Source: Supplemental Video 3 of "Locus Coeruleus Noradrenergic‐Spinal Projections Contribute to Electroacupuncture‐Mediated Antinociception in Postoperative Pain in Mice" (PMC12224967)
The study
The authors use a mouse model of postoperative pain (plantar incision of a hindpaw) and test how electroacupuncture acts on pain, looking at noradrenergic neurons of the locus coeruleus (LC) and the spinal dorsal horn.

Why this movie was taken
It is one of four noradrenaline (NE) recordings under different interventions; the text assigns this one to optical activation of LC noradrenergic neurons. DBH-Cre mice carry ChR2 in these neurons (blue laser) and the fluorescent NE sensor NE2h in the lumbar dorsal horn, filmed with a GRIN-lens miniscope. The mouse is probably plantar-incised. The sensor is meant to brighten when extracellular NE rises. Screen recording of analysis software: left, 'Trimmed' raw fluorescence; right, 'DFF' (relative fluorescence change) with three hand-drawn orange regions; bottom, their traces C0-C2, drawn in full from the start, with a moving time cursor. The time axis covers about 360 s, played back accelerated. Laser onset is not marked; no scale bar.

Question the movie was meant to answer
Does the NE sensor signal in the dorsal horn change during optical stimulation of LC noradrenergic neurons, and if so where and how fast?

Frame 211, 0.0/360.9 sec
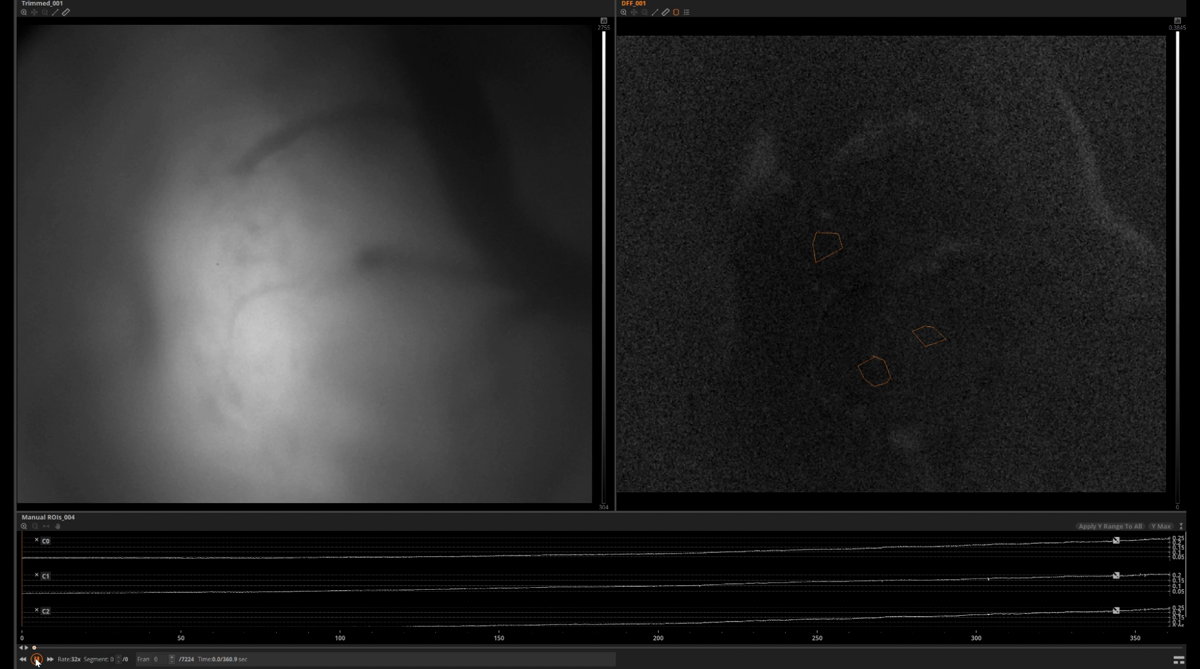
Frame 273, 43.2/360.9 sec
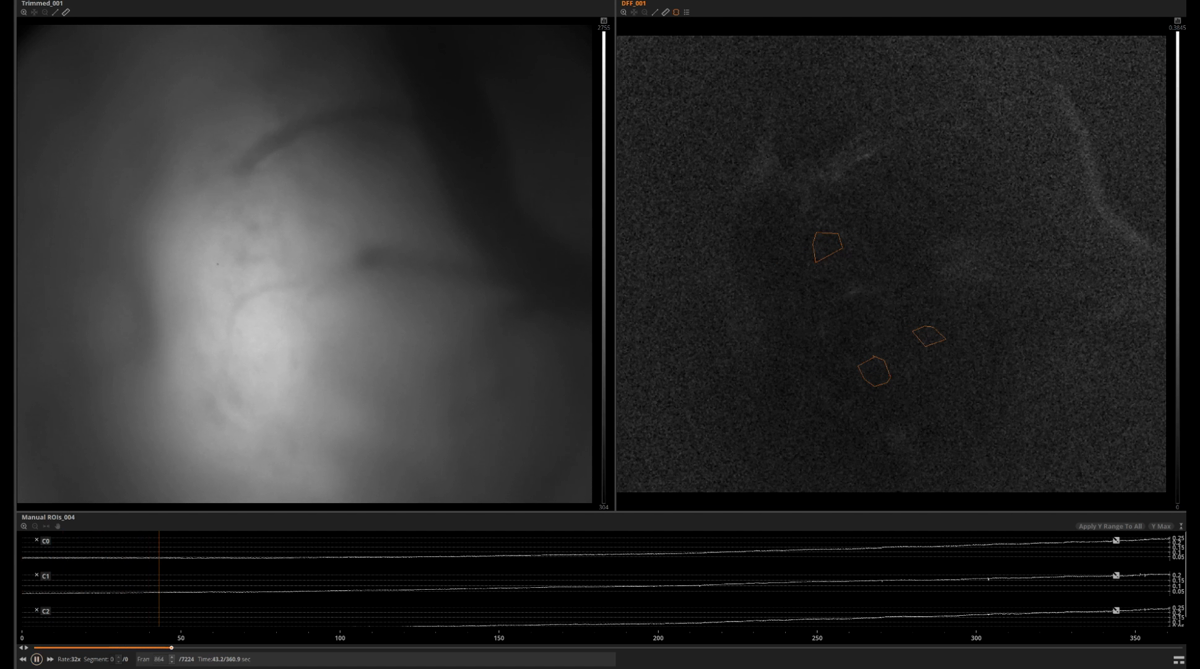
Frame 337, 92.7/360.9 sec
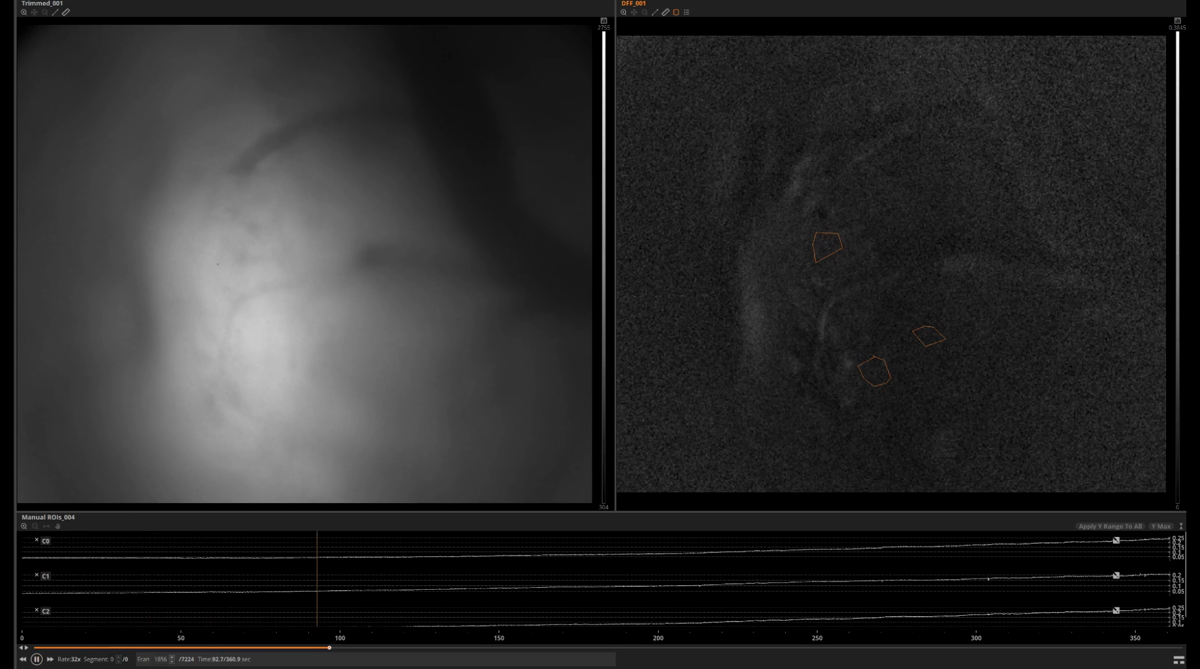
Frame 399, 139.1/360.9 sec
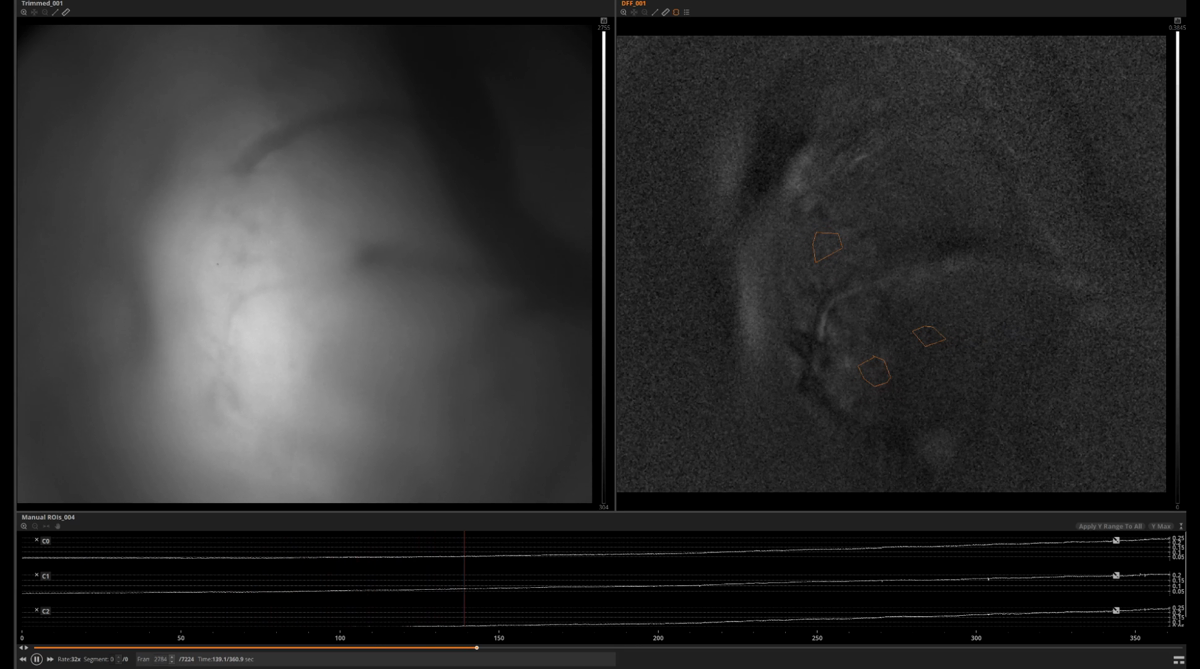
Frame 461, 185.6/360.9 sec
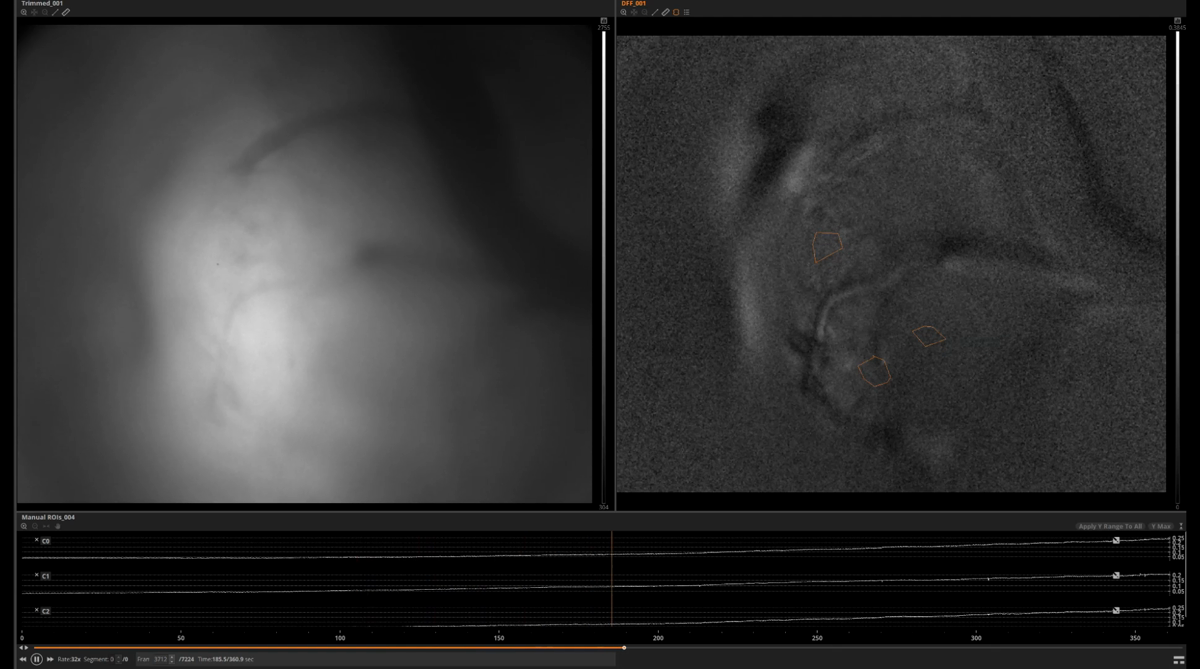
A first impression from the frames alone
Possible unintended drive: the imaging light itself may activate ChR2 in LC axons within the dorsal horn. Seen: the NE2h signal climbs for six minutes with no step, plateau or return. The gain is largest in the bright core and about half as large in the outer margin. Established: ChR2 is activated by blue light and travels into axons, and green NE sensors are normally excited with blue light. Inference: if DBH-Cre neurons carry ChR2 in their spinal terminals, continuous miniscope excitation could depolarise those terminals from the first frame. NE would then be released where the light is strongest, whether or not the LC laser is on. That would explain a step-free rise centred on the illuminated core. Slow optical drift remains an equally open alternative.

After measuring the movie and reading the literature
Imaging light probably did not start the rise
In one mouse movie the noradrenaline sensor signal in the spinal cord changes little for about the first minute and then climbs slowly, and its apparent concentration in the bright centre also appears in three other movies of the study without a blue activating laser, so the movie gives little reason to think that the microscope's own light caused the climb, although the control that would settle it was not filmed.

The control that would decide this question, a ChR2 mouse imaged with the LC laser off, was not filmed. What follows rests on one ChR2 movie, three comparison movies and a plotted group mean.

The first reader saw noradrenaline-sensor fluorescence climb throughout the recording, most in the bright core, and asked whether the miniscope's blue light was itself exciting ChR2 in LC axons. The climb is real: by the end 144/144 bright and 360/360 dim tiles have brightened, by 16% and 12%. The two features that pointed to the imaging light are weak.

Timing. A trigger present from the first frame should raise the signal from the first frame. Field-mean DFF reads 0.041, 0.044, 0.044, 0.044 over 80 s and then accelerates to 0.179. The first minute is not perfectly flat: bright tiles gain 0.49%, a creep that is measurable over 0-60 s but indistinguishable from zero over 30-60 s. The core's curve has no demonstrable sharp onset. In the paper, the mean of 18 trials from 3 mice falls through a 60 s baseline and turns upward only after laser onset. That this movie's laser also began at 60 s is inferred from its length.

Location. Bright tiles end with 1.35 times the gain of dim tiles. The same comparison gives 1.44 for electroacupuncture, 1.33 for sham and 1.31 for halorhodopsin, where the signal falls. Subtracting the display floor brings the ChR2 value to 0.93. The early core lead remains after correction (1.74), which would favour the reader, but sham (2.61) and electroacupuncture (1.36) show it too, with falling signals. Core weighting is therefore no signature of ChR2, though the opsin status of the acupuncture mice is unstated.

Drift is substantial. The large vein moves about 3.8 px, the halorhodopsin movie loses 4.5% in its first minute, and published GFP controls show that blood-related effects can mimic NE sensors. No reference channel is described for the miniscope.

Crosstalk is still a fair design concern. Blue light on LC terminals releases NE in slices, and miniscope light can fire opsin-bearing cells. Excitation power is not reported. A steady tone set before the trimmed start cannot be excluded.

Verdict: the rise is seen and the paper plots it. Its cause is untested here; laser-evoked NE, drift or a mixture is likelier than imaging-light drive (about 7%).

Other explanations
1) Imaging light drives ChR2 terminals from frame 1 (the reader's idea), ~7%. For: DIO-ChR2(H134R) in LC and a green sensor in the same mice; LC terminals release NE to blue light; miniscope light can activate an opsin; early creep of 0.49% in bright tiles. Against: creep fades by 30-60 s, when the EA movie, without blue laser, rises faster (1.14+-0.40 against 0.43+-0.38 %/100 s; overlapping at 2 SE); core weighting is common to 4 of 4 movies; Fig. 4G baseline falls; a constant drive should rise fast and saturate (inference).
2) Drift or haemodynamics as the main cause, ~30% (within the 80%). For: non-rigid movement, drifts in 3 of 3 other movies. Against: Fig. 4G turns up after onset in the group mean; sham does not rise.
3) Steady NE tone from imaging light reached before the trimmed start: not excluded, but does not explain the rise.
4) Imaging light enhancing laser-evoked release: untestable here.
5) LC laser light leaking into the camera: no step seen near 60 s; unlikely.
The remaining probability is left to 3-5 and unknown causes.

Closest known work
Nearest: PMC6066578 (opened): miniscope imaging LED depolarises ChrimsonR neurons in slices, with spiking at 0.4 mW/mm2. Same concern; differs in opsin, in using somata, and in having no NE sensor or cord. 
PMC10244638 (opened): blue-light crosstalk among opsins depends on wavelength, irradiance and duration.
PMC5550275 (opened): blue light on LC-ChR2 terminals in amygdala slices releases NE, clearance half-time ~2 s; deliberate stimulation, not cord.
PMC12119086 (opened): GFP controls explain a large fraction of GRAB responses, including GRAB-NE1m; cortex, faster events.
PMC11740930 (abstract opening only): repeated LC stimulation steeply lowers NE release.
Left as new: only the untested application to LC terminals in the cord under a miniscope; this movie does not demonstrate it.

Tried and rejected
Early creep as an edge-motion effect: not supported, since low- and high-gradient bright tiles rise alike (0.44 and 0.54% at 45-60 s). Supralinear gain with brightness: quadratic term positive at 45-310 s, interval includes zero at the end; brightness mixes expression with light, so it neither proves nor excludes light dependence. Single sharp hinge: fits worse than smooth curves. Same animal in EA and main movies: vessel layouts not matched by eye. Saturation: absent. Limits: background floor is the display minimum, not a measured dark level; other movies' limits were read by eye (sham floor 368 the least legible); the sham clock is approximate; ChR2 group is one movie plus a plotted mean.

